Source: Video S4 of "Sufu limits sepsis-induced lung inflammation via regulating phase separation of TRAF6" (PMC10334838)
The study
The authors ask how TRAF6, a signalling protein and ubiquitin ligase downstream of Toll-like receptors, is organised in cells during the response to bacterial lipopolysaccharide (LPS), and whether the Hedgehog pathway protein Sufu affects this. They use mice, macrophages, cultured cell lines and purified proteins.

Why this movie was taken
It is part of the live-cell description of TRAF6 after LPS. The cells are a stable line expressing GFP-tagged TRAF6 (green), made from HEK-293-derived Blue cells that carry the LPS receptor TLR4 with MD-2 and CD14. They were given LPS for 30 min and then imaged on a Leica SP8 confocal microscope. One close-up field is shown; a fixed white arrow marks the TRAF6 signal the authors want viewed. The printed clock runs from 0 to 84 s over 85 frames, about 1 s apart. Scale bar 2 µm. Videos S3 and S4 share one legend, which does not say how they differ.

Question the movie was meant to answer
How does the GFP-TRAF6 signal in a living LPS-treated cell behave over time, in particular near the arrow?

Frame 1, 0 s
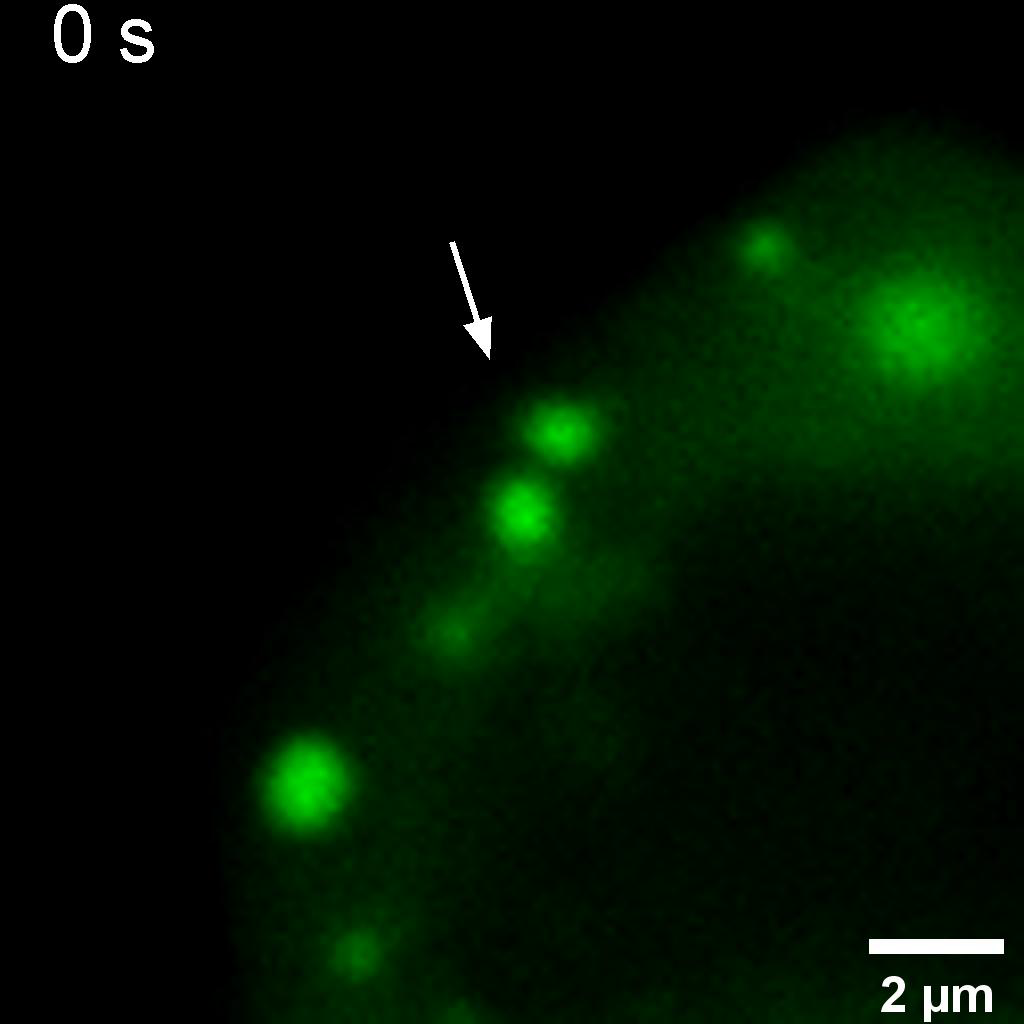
TRAF6 relays the LPS signal inside this cell. In earlier work, LPS bound by CD14, MD-2 and TLR4 recruits MyD88 and IRAK kinases, which engage TRAF6. TRAF6 forms trimers through its C-terminal domain and its RING domains dimerise, so it can build large networks that make K63-linked ubiquitin chains. These chains recruit TAK1 and IKK and lead to NF-κB activation. Such multivalent binding can also drive a protein to condense into liquid-like droplets, so the test here is whether TRAF6 bodies move, fuse and round up, or stay as rigid aggregates.

About 30 min into LPS, GFP-TRAF6 is already split between a dilute cytoplasmic pool and concentrated bodies in the thin cytoplasm at the cell edge. The dark interior they border is probably the nucleus, which would exclude most of the protein. The largest sharp body is round and about 1.4 µm across, which fits surface tension but does not prove fluidity. Near the arrow, two bodies of about 1.2 µm sit almost touching, still separated by a dimmer gap, so they are candidates for fusion. Fainter, blurred bodies probably lie out of focus. A single frame cannot exclude TRAF6 on vesicles or clustering caused by overexpression, and without an untreated cell it cannot show that LPS formed these bodies.

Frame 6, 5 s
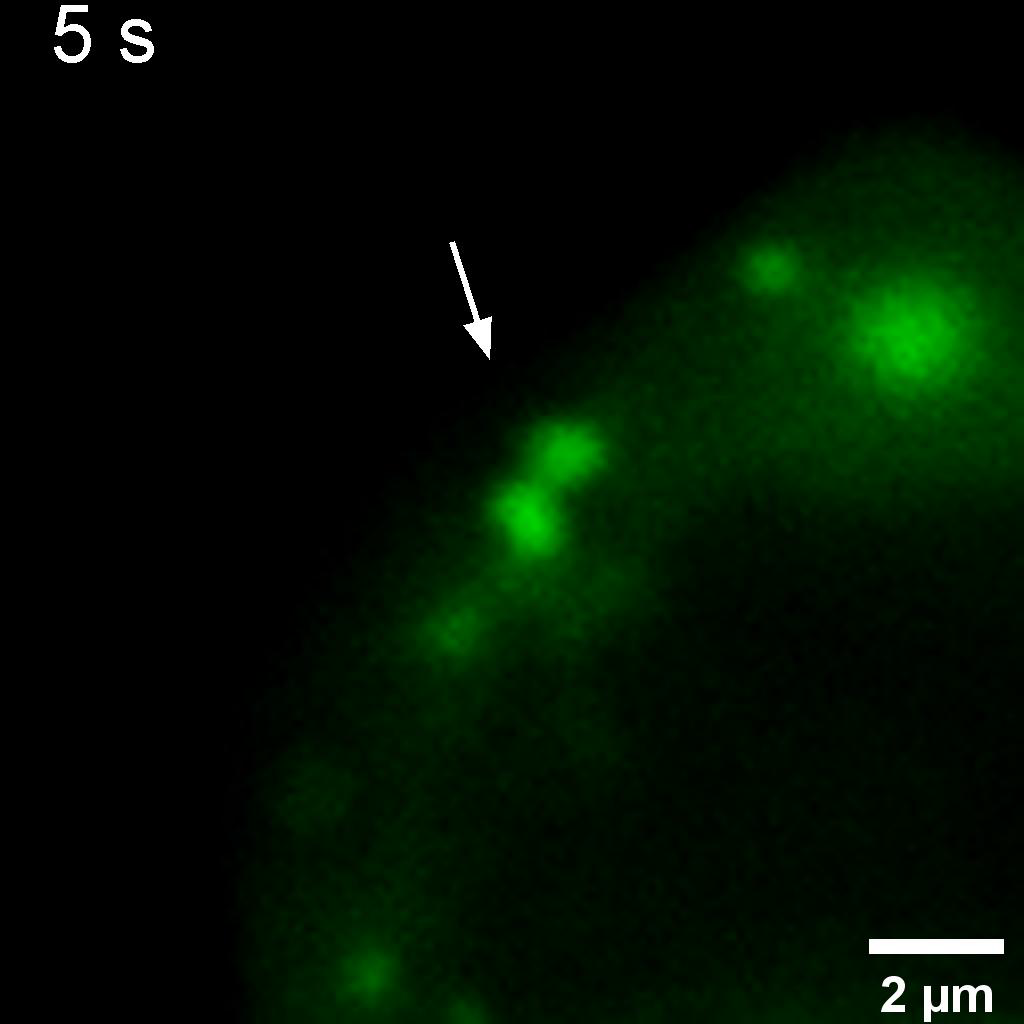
The two TRAF6 bodies near the arrow are coming into contact. Their centres move from about 1.3 to 1.2 µm apart, and by 4–5 s the dim gap has partly filled with signal. This could be the start of a neck between two droplets, but they keep two lobes, so fusion is not shown: sticky clusters, or overlap within the optical resolution, would look the same.

The large round body near the cell edge stays bright through 4 s, then loses about 93% of its GFP signal by 5 s, leaving a faint patch of similar size. The cytoplasm within roughly 1.5 µm of it dims by about a fifth at the same moment, while the pair near the arrow does not. A focused laser pulse would do this, and five images before a bleach is the recovery (FRAP) protocol the authors describe for their companion movies, so photobleaching is very likely, although this movie's own legend does not mention it. TRAF6 itself would then still be there, with its GFP dark. Dissolution would have brightened the surrounding cytoplasm, not dimmed it. Returning signal will report TRAF6 exchange with the cytoplasm.

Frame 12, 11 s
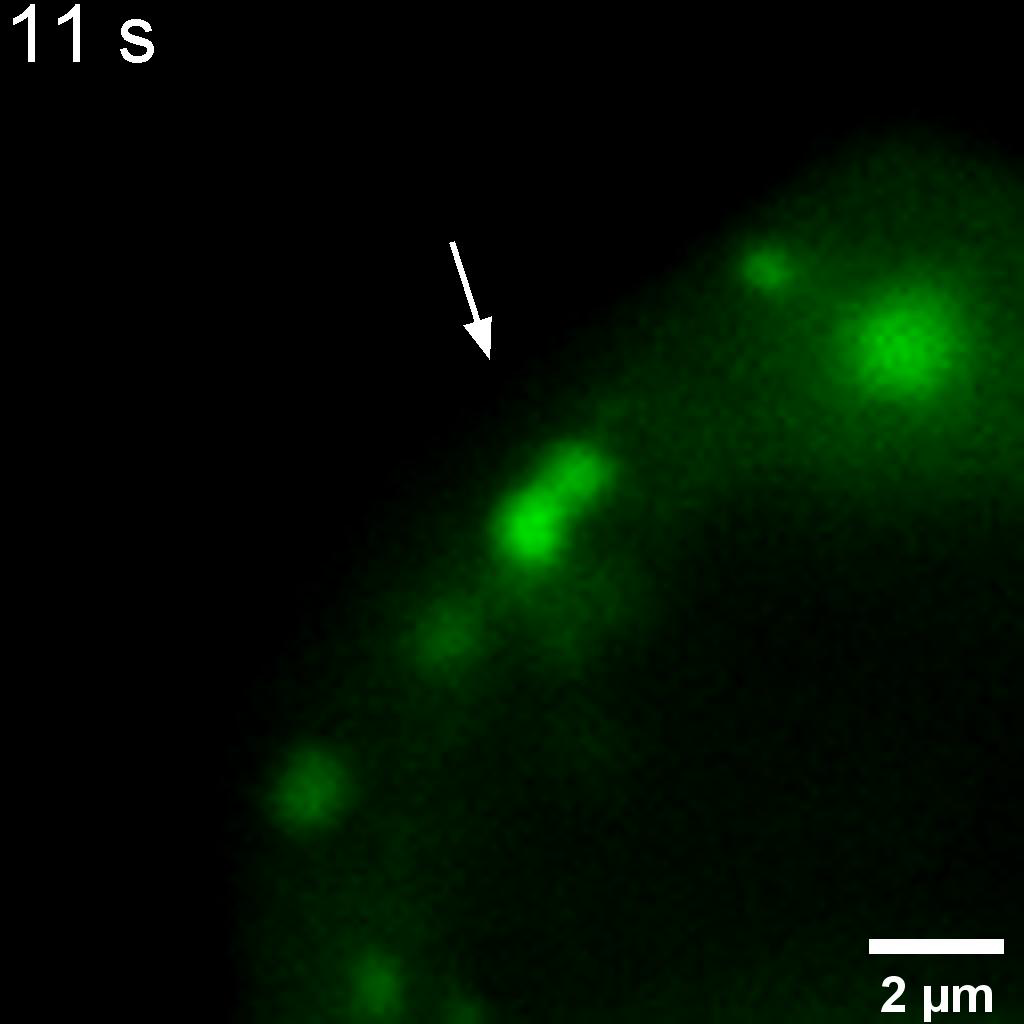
TRAF6 is probably exchanging between the darkened body and the surrounding cytoplasm. Its GFP signal climbs steadily from about 7% of the starting level at 5 s to about a third at 11 s, in the same place and at about the same size. This strengthens the bleaching reading: the body stayed put, and unbleached GFP-TRAF6 probably diffused in as bleached molecules left. New synthesis is far too slow, and no neighbouring body visibly merges with it. Centre and edge refill almost in step, without a lasting bright rim, so its TRAF6 is not locked in place. That alone does not make it a liquid: in other systems, molecules binding to clustered sites also recover after a whole structure is bleached (PMC9758202). Partial return of GFP from a reversible dark state could contribute.

The paired bodies now share a continuous bright bridge, consistent with a neck between condensates. Their centres remain about 1.1 µm apart, however, and they have not rounded into one. The lower lobe looks brighter and the upper one smaller, perhaps through TRAF6 transfer, or a focus shift. Fusion is likely but incomplete, so relaxation may be slow.

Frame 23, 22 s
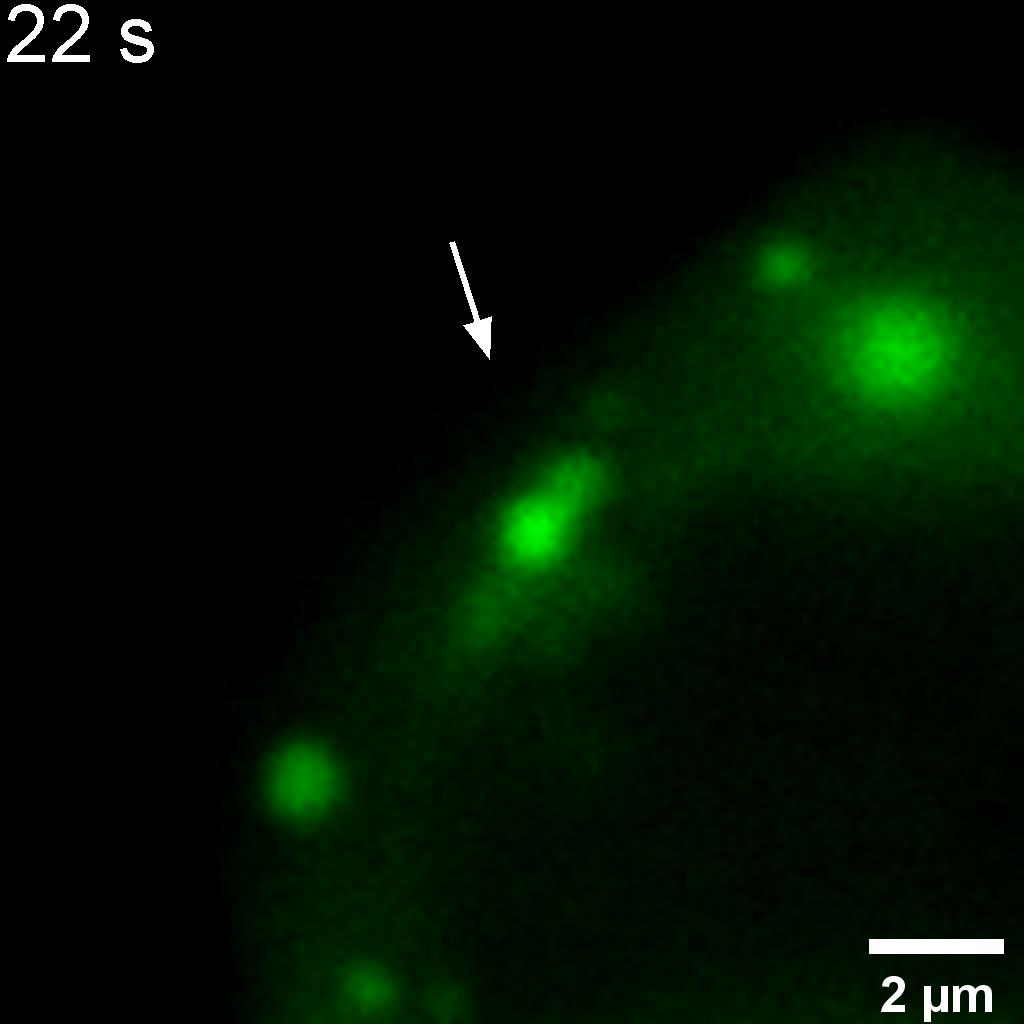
TRAF6 continues to refill the darkened body. Its GFP signal rises from about a third of the pre-bleach level at 11 s to nearly 60% at 22 s, and the body stays round at about the same size, shifting by only about 0.2 µm. Half of the eventual return takes roughly 10 s, so much of the TRAF6 there seems mobile.

The joined pair becomes more unequal: the lower lobe stays brightest while the upper one fades and narrows to a shoulder, with no clear gap between them. A liquid could do this by draining TRAF6 through the neck into the larger lobe. An upper lobe tilting out of focus would look similar, but the pair's summed signal falls by only about 5%, which suits transfer slightly better. Their centres are still about 0.9 µm apart and they have not rounded up, so any relaxation is slow, probably because the material is viscous or confined.

A third, fainter TRAF6 body holds still until about 18 s, then moves roughly half a micron toward the pair, stretching into a dim streak by 22 s. It may be about to join them, but contact in the same plane is not shown.

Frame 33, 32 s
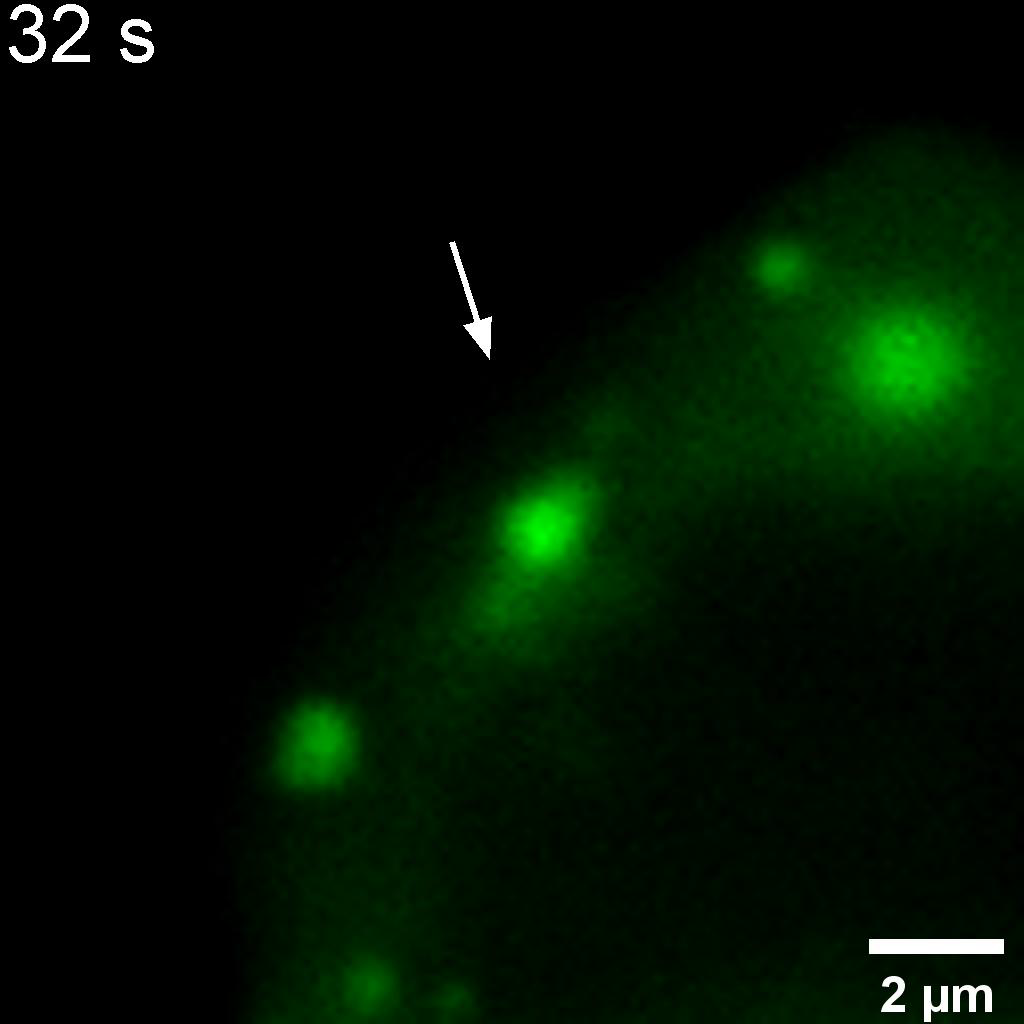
The joined TRAF6 bodies near the arrow are drawing into one. The upper lobe, still a distinct shoulder at 22 s, shortens until by 32 s only a stubby taper remains on a single bright body. As it shortens, the body also widens, from about 0.8 µm across soon after contact to about 0.95 µm (at half brightness), with its summed signal nearly unchanged. Surface tension pooling two droplets would do this. A rigid pair rotating out of the focal plane would shorten but not widen, so the fluid reading gains support. Roughly 25 s from contact to near-rounding suggests viscous material.

The third, fainter TRAF6 body draws closer and now abuts the lower side of the pair, but it stays blurred, so it may lie above or below rather than merge.

The refilled body gains GFP-TRAF6 more slowly, from nearly 60% to about 63% of its pre-bleach level, as exchange would slow on nearing equilibrium. After about 25 s it moves roughly half a micron along the cell edge toward the pair. Neighbouring bodies do not share this shift, so local cytoplasmic flow or motor-linked transport is more likely than whole-cell drift. Its slightly angular outline at 32 s may be real deformation or motion during the scan.

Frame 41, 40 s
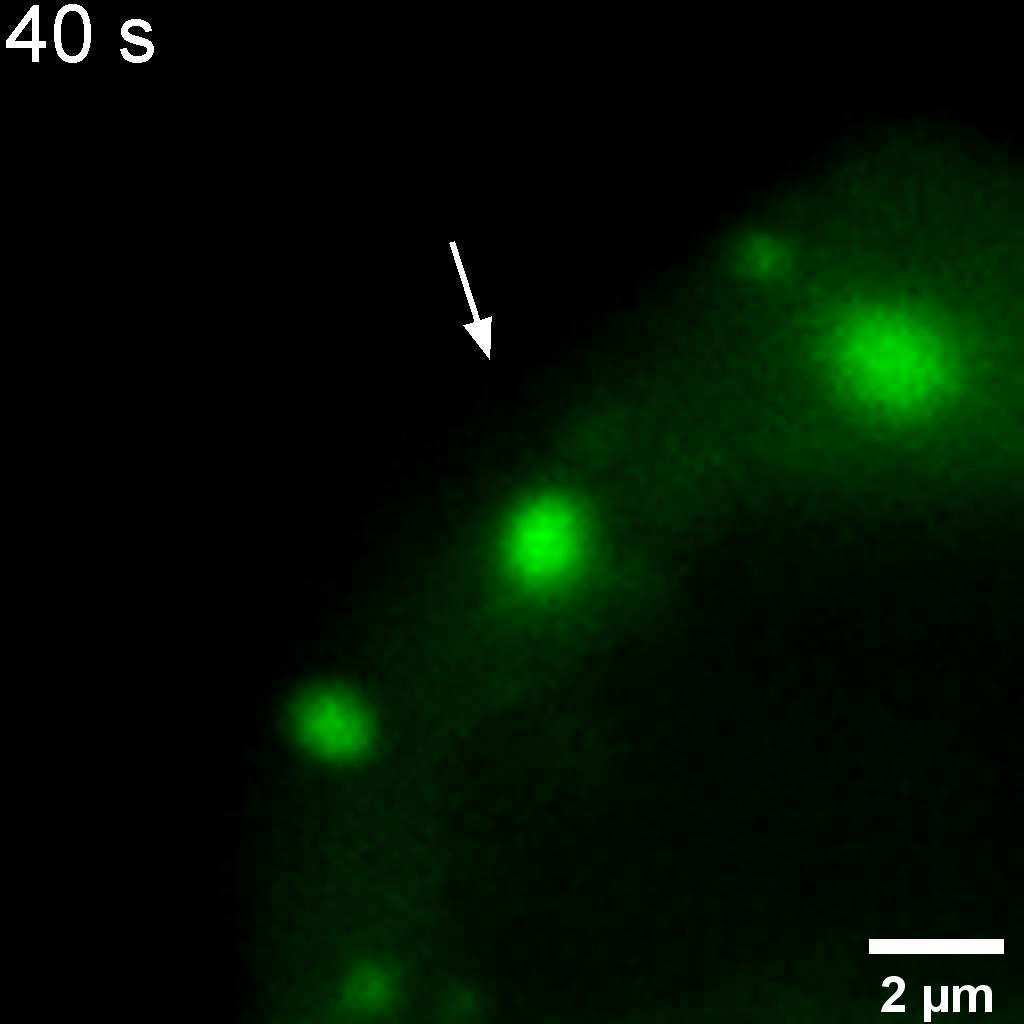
The TRAF6 pair near the arrow has become a single compact, nearly round body. The taper left at 32 s shortens through about 37 s and is gone by 39–40 s, without a fragment visibly splitting off. The body is now about 1.0 µm wide at half brightness, a quarter wider than the pair at contact, as expected if two equal spheres pool their volume (a factor of 1.26). Two bodies merely stacked in depth would not widen this way unless blurred, so coalescence is the better reading. Contact to rounding took about 35 s, so TRAF6 would then behave as a viscous liquid.

The third, blurred TRAF6 body shrinks against the lower side and fades by about 37–40 s. The main body gains a few per cent to a tenth in signal meanwhile, which leans toward absorption, although movement out of focus is not excluded.

The refilled body loses its angular outline by 35–36 s, which fits a deformed droplet relaxing, then becomes slightly oval again as it moves another 0.4 µm toward the merged body. Its GFP-TRAF6 signal rises from about 63% to 71% of the pre-bleach level, so exchange continues.

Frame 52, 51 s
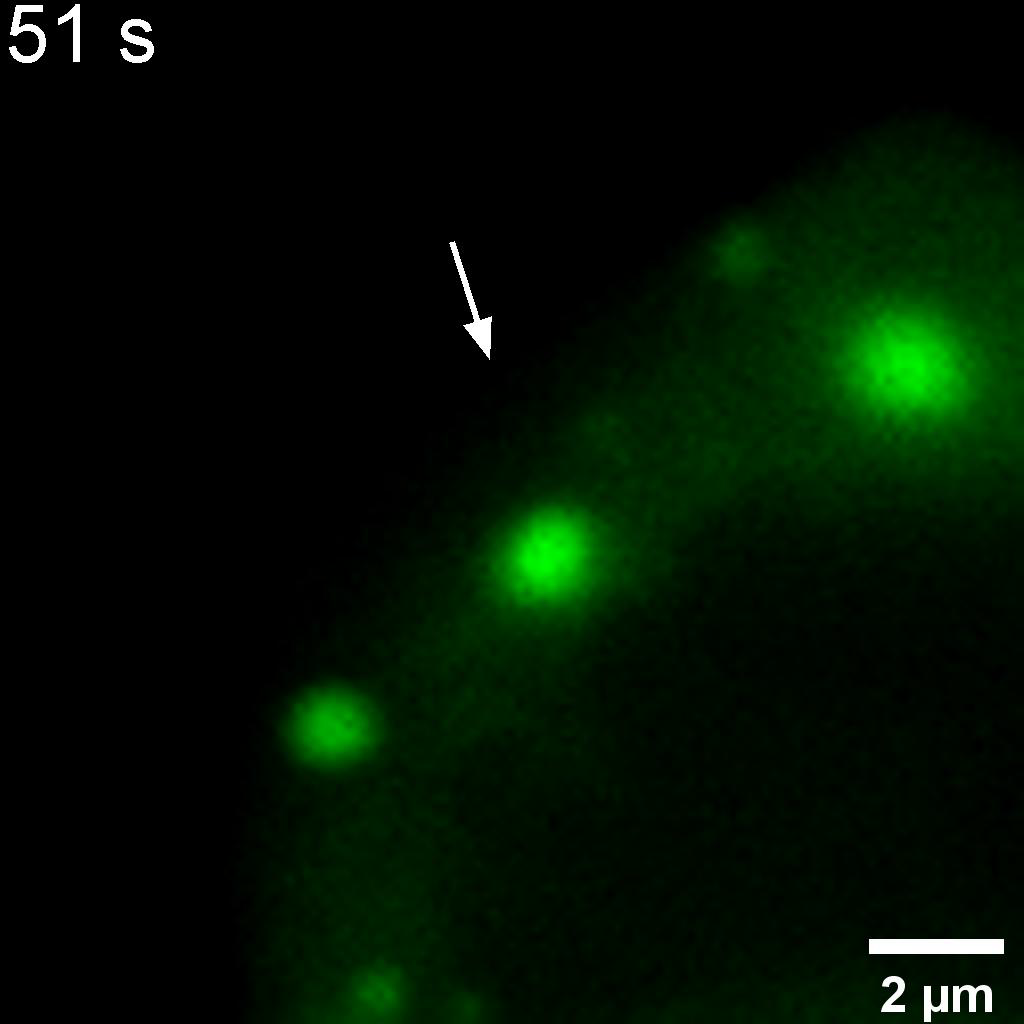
The merged TRAF6 body near the arrow holds its compact, nearly round shape for the whole interval while shifting only about 0.2 µm. A pair merely tilted along the viewing axis could have shown two lobes again as it moved, so this persistence favours coalescence, though it cannot rule out a pair stacked in depth. The third, blurred body does not reappear beside it, which fits absorption without proving it.

The refilled body stops advancing along the cell edge and looks round again by 47–51 s after some slight flattening, as surface tension would restore a soft droplet. Its GFP-TRAF6 signal changes little, reaching about 73% of its own pre-bleach level some 46 s after the probable bleach, so a plateau now looks likely. A less mobile TRAF6 fraction could limit recovery, but so could a local pool depleted by the bleach, which also dimmed the surrounding cytoplasm at 5 s.

The other bodies shift a few tenths of a micron in differing directions, which fits local cytoplasmic motion.

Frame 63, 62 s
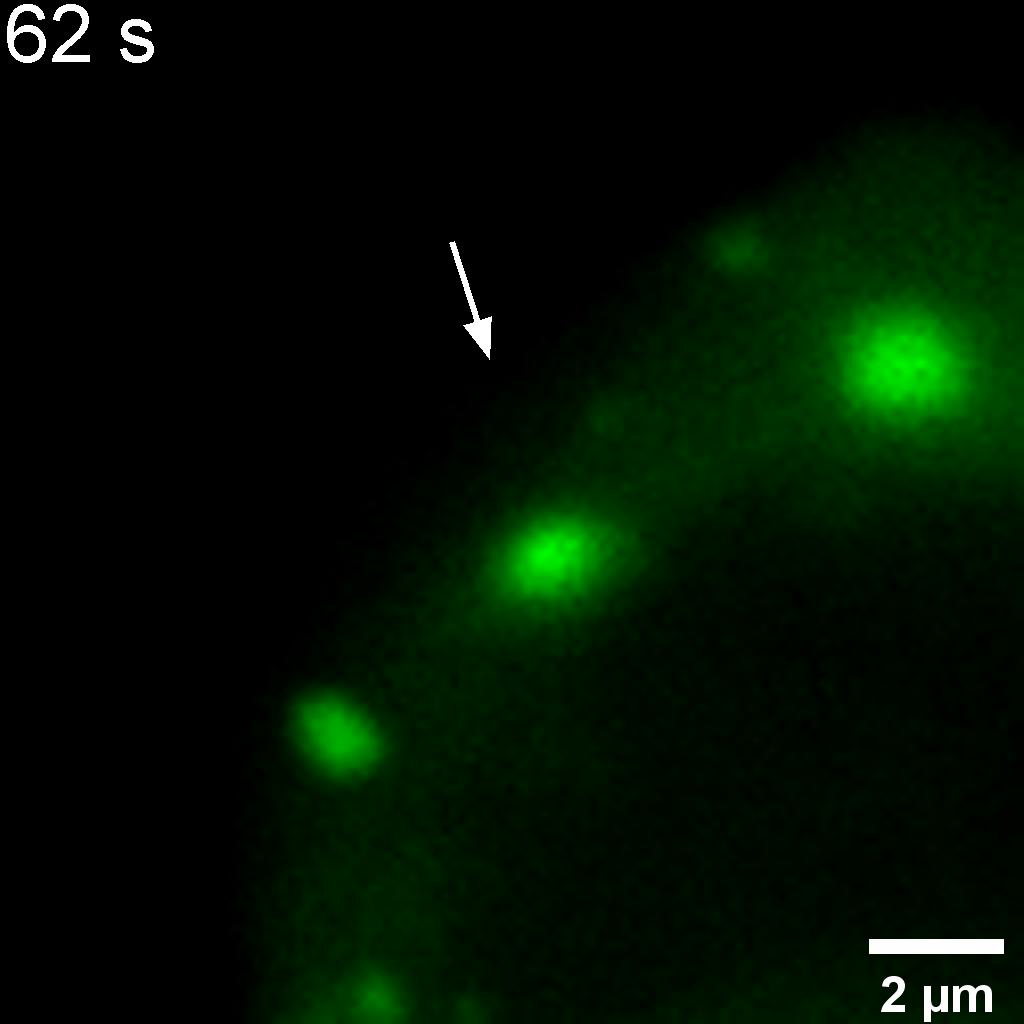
The merged TRAF6 body near the arrow loses its round shape. From 53 s it stretches roughly along the cell edge, is longest at about 55–57 s, about 1.4 times as long as wide, then shortens slightly but is still oval at 62 s. It narrows by about a tenth as it lengthens, as one soft body being drawn out would. Cytoplasmic flow or squeezing between the cell edge and the probable nucleus could do this; the cell edge beside it lies about 0.3 µm further in than at the start, unless focus has changed. No gap or second bright lobe appears, the body stays wider than either original, and its long axis is turned from that of the first pair. The two original bodies tilting back into view is therefore less likely, but the lost third body returning beside it could also lengthen it.

The refilled body also becomes oval from about 55 s, but across the cell edge. The differing directions argue against drift or scan distortion and suggest local forces on soft material, though rotation of non-spherical bodies would look similar. Its GFP-TRAF6 signal gains little, which supports a recovery plateau.

